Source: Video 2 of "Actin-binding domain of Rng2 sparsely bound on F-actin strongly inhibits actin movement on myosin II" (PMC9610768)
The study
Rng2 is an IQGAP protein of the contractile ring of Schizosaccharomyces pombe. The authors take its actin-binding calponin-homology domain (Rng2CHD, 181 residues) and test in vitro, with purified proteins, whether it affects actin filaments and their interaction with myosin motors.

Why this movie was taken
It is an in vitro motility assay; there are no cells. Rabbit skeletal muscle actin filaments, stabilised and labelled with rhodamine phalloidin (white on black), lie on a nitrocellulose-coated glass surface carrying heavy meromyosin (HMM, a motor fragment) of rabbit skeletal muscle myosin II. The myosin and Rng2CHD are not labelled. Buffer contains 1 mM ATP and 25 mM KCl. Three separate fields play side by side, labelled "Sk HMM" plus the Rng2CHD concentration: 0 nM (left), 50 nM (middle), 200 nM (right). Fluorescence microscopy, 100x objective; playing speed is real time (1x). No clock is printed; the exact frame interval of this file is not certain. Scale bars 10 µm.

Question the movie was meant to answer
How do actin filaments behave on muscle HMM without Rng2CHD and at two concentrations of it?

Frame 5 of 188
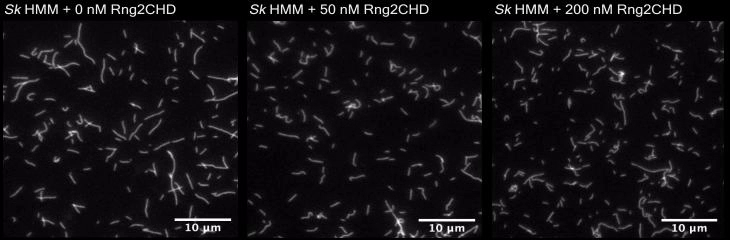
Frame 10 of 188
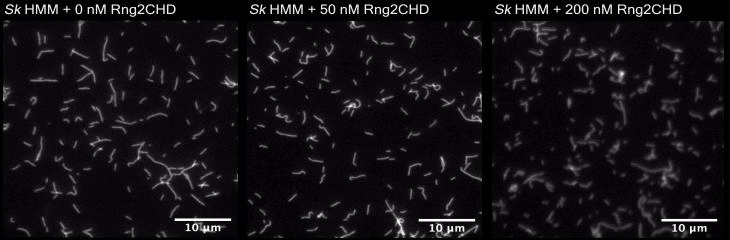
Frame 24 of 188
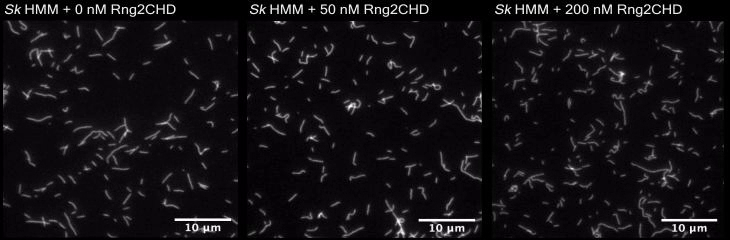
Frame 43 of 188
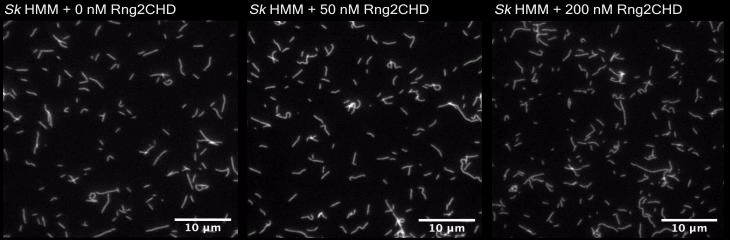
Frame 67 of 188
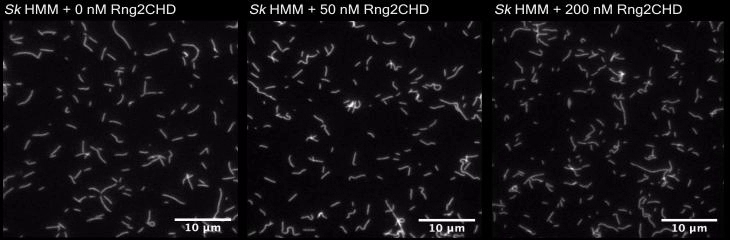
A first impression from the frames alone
At 50 nM the same minority of filaments may do most of the moving, so mobility looks split into two lasting classes. In my notes roughly a sixth to a third of filaments advance measurably in each interval, yet about half are still in place after 150 frames. If every filament had the same independent chance of moving in each of about seven intervals of roughly 20 frames, only about 10-20% should remain. The excess of unmoved filaments suggests that being held or mobile persists for tens to hundreds of frames. Possible causes are cooperative Rng2CHD binding that leaves some filaments heavily decorated and others nearly bare, surface patches with different head activity, or filament length. A uniform partial slowing of all filaments would not predict this. The calculation uses my approximate fractions, not tracked statistics.

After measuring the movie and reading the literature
Stuck actin filaments mostly stay stuck
In one field with 50 nM Rng2CHD on muscle myosin, 53 of 82 tracked filament segments longer than 1 µm never moved, 19 moved throughout and only 10 did both; the paper already plots this stuck/moving split, but not how long a filament keeps its state.

The test that would settle the cause, Rng2CHD occupancy against speed on the same filament, cannot be run here, and there is no second 50 nM field. What follows is one field over 47 s.

In that field most filaments stay exactly where they are while a minority glides past. The first reader guessed from stills that the same minority does most of the moving, and tracking agrees. Of 82 tracks longer than 1 um, 53 never moved, 19 moved in every window and 10 did both. A filament of any length that had moved in one 10-frame window moved in the next 82% of the time (track-level interval 76-88%), against 5% (3-8%) for one that had not. Of 70 isolated filaments 59% kept their place for 43 s; independent chances predict 10%. Shuffling among filaments of similar length never reproduced this. The 200 nM field yields almost no movers by the same method, so noise is not the source.

The classes are not absolute. Four stops and six starts among filaments over 1 um suggest about one minute gliding and four minutes held, with wide limits. Gliders are also slowed about tenfold, so slowing and holding coexist.

Broad surface patches are unlikely: neighbours 1.4-3 um apart are no more alike than distant filaments, though nearer pairs are too few to judge. Dense traps predict about 50 stops; 2-10 were seen. Rare, long holds by dead heads remain possible. Length is not the main cause, but it is not irrelevant: the shortest filaments move more often, and among the few long gliders the longer are slower. A state carried by the filament also remains possible, since 19 gliders kept their own speeds, independently of length.

None of the four other movies opened shows the same clean split: speeds are graded at 100 nM on myosin II filaments, nearly all filaments move in ATP+ADP, and Dictyostelium myosin II has no large held class.

The split itself is in the paper. Fig S1E reports 52% immobile and 48% moving at 50 nM, and the authors say that Rng2CHD raises the immobile fraction besides slowing the movers. Fig S2 and Table S1 add no per-filament data. Pauses and non-motile fractions from strongly bound or dead heads are known. What I did not find is how long each filament keeps its state. That is a modest addition, and its molecular cause is untested.

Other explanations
1. Cooperative Rng2CHD loading, heavy on some filaments and bare on others (the first reader's main suggestion): about 30%. The deciding test, occupancy against speed on the same filament, cannot be run: Rng2CHD is unlabelled, and Fig 3C gives only mean brightness of five filaments. For: lasting graded speeds. Against: binding is described as transient (Video 8 legend), and at 200 nM with ADP nearly all filaments move, so loading alone does not hold them.
2. Surface patches: about 5% for patches wider than 1.4 um. Mobile share near mobile vs static neighbours 0.286 vs 0.285 (1.4-2.1 um, 135 pairs) and 0.276 vs 0.309 (2.1-3.0 um, 194 pairs). Below 1.4 um only 19 pairs (0.53 vs 0.47), so small patches are untested. Glider paths lie no farther from static sites than random points (1.31 vs 1.34 um).
3. Dense point traps: about 5%; predict 47-53 stops, 2-10 seen. This assumes every contact holds at once; rare long holds are NOT excluded.
4. Length: not the main cause, about 5%. Rho with speed -0.09, p=0.34; mobile share 38, 24, 14, 40% over four bins. Against this: filaments <0.8 um moved more often (57% vs 23-28%) and supply most mixed tracks, and among gliders >1.5 um the longer ones were slower (rho -0.5 to -0.6, n=9-11).
5. Brightness or bundling: about 5%; p=0.37 and 0.22. In one bin (1-1.5 um) gliders were dimmer per length (931 vs 1108), untested.
6. Never released after the rigor start (ATP and Rng2CHD injected together): possible for many of the never-moved tracks; starts were seen, so not all.
7. Noise or drift: <1%.

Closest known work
PMC9610768 (source; passages and figures opened): nearest. Same: immobile and moving populations at 50 nM. Left as new: time memory, rare switching, lasting individual glider speeds, no broad patches.
PMC5524339 (opened, passages). Same: muscle HMM assay with few strong-binding mutant heads gives pauses, constant-speed runs and a plotted non-motile fraction. Differs: holds come from added mutant myosin; movers are faster.
PMC6494787 (opened, passages). Same: dead heads reduce the motile fraction. Differs: no actin-binding protein.
PMC5071871 (search abstract only). Cooperative cofilin/HMM clusters; not filament mobility classes.
PMC8315802 (search abstract only). IQGAP CH-domain fragment bends actin; no mobility persistence in the abstract.

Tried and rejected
Length, brightness and width as predictors. Patches by neighbour pairs and path distance. Dense traps by stops per um; I first read this as excluding all surface causes, then saw that rare long holds give the same counts and dropped it. Window-level significance replaced by resampling whole tracks. Early/late correlation at 200 nM (rho 0.42) is at wobble scale and shows that part of such correlations needs no gliding. 0 nM tracks last too few frames (one of 4392 reaches 40) for transition statistics, so whether its static class behaves alike was tested only by survival in place.

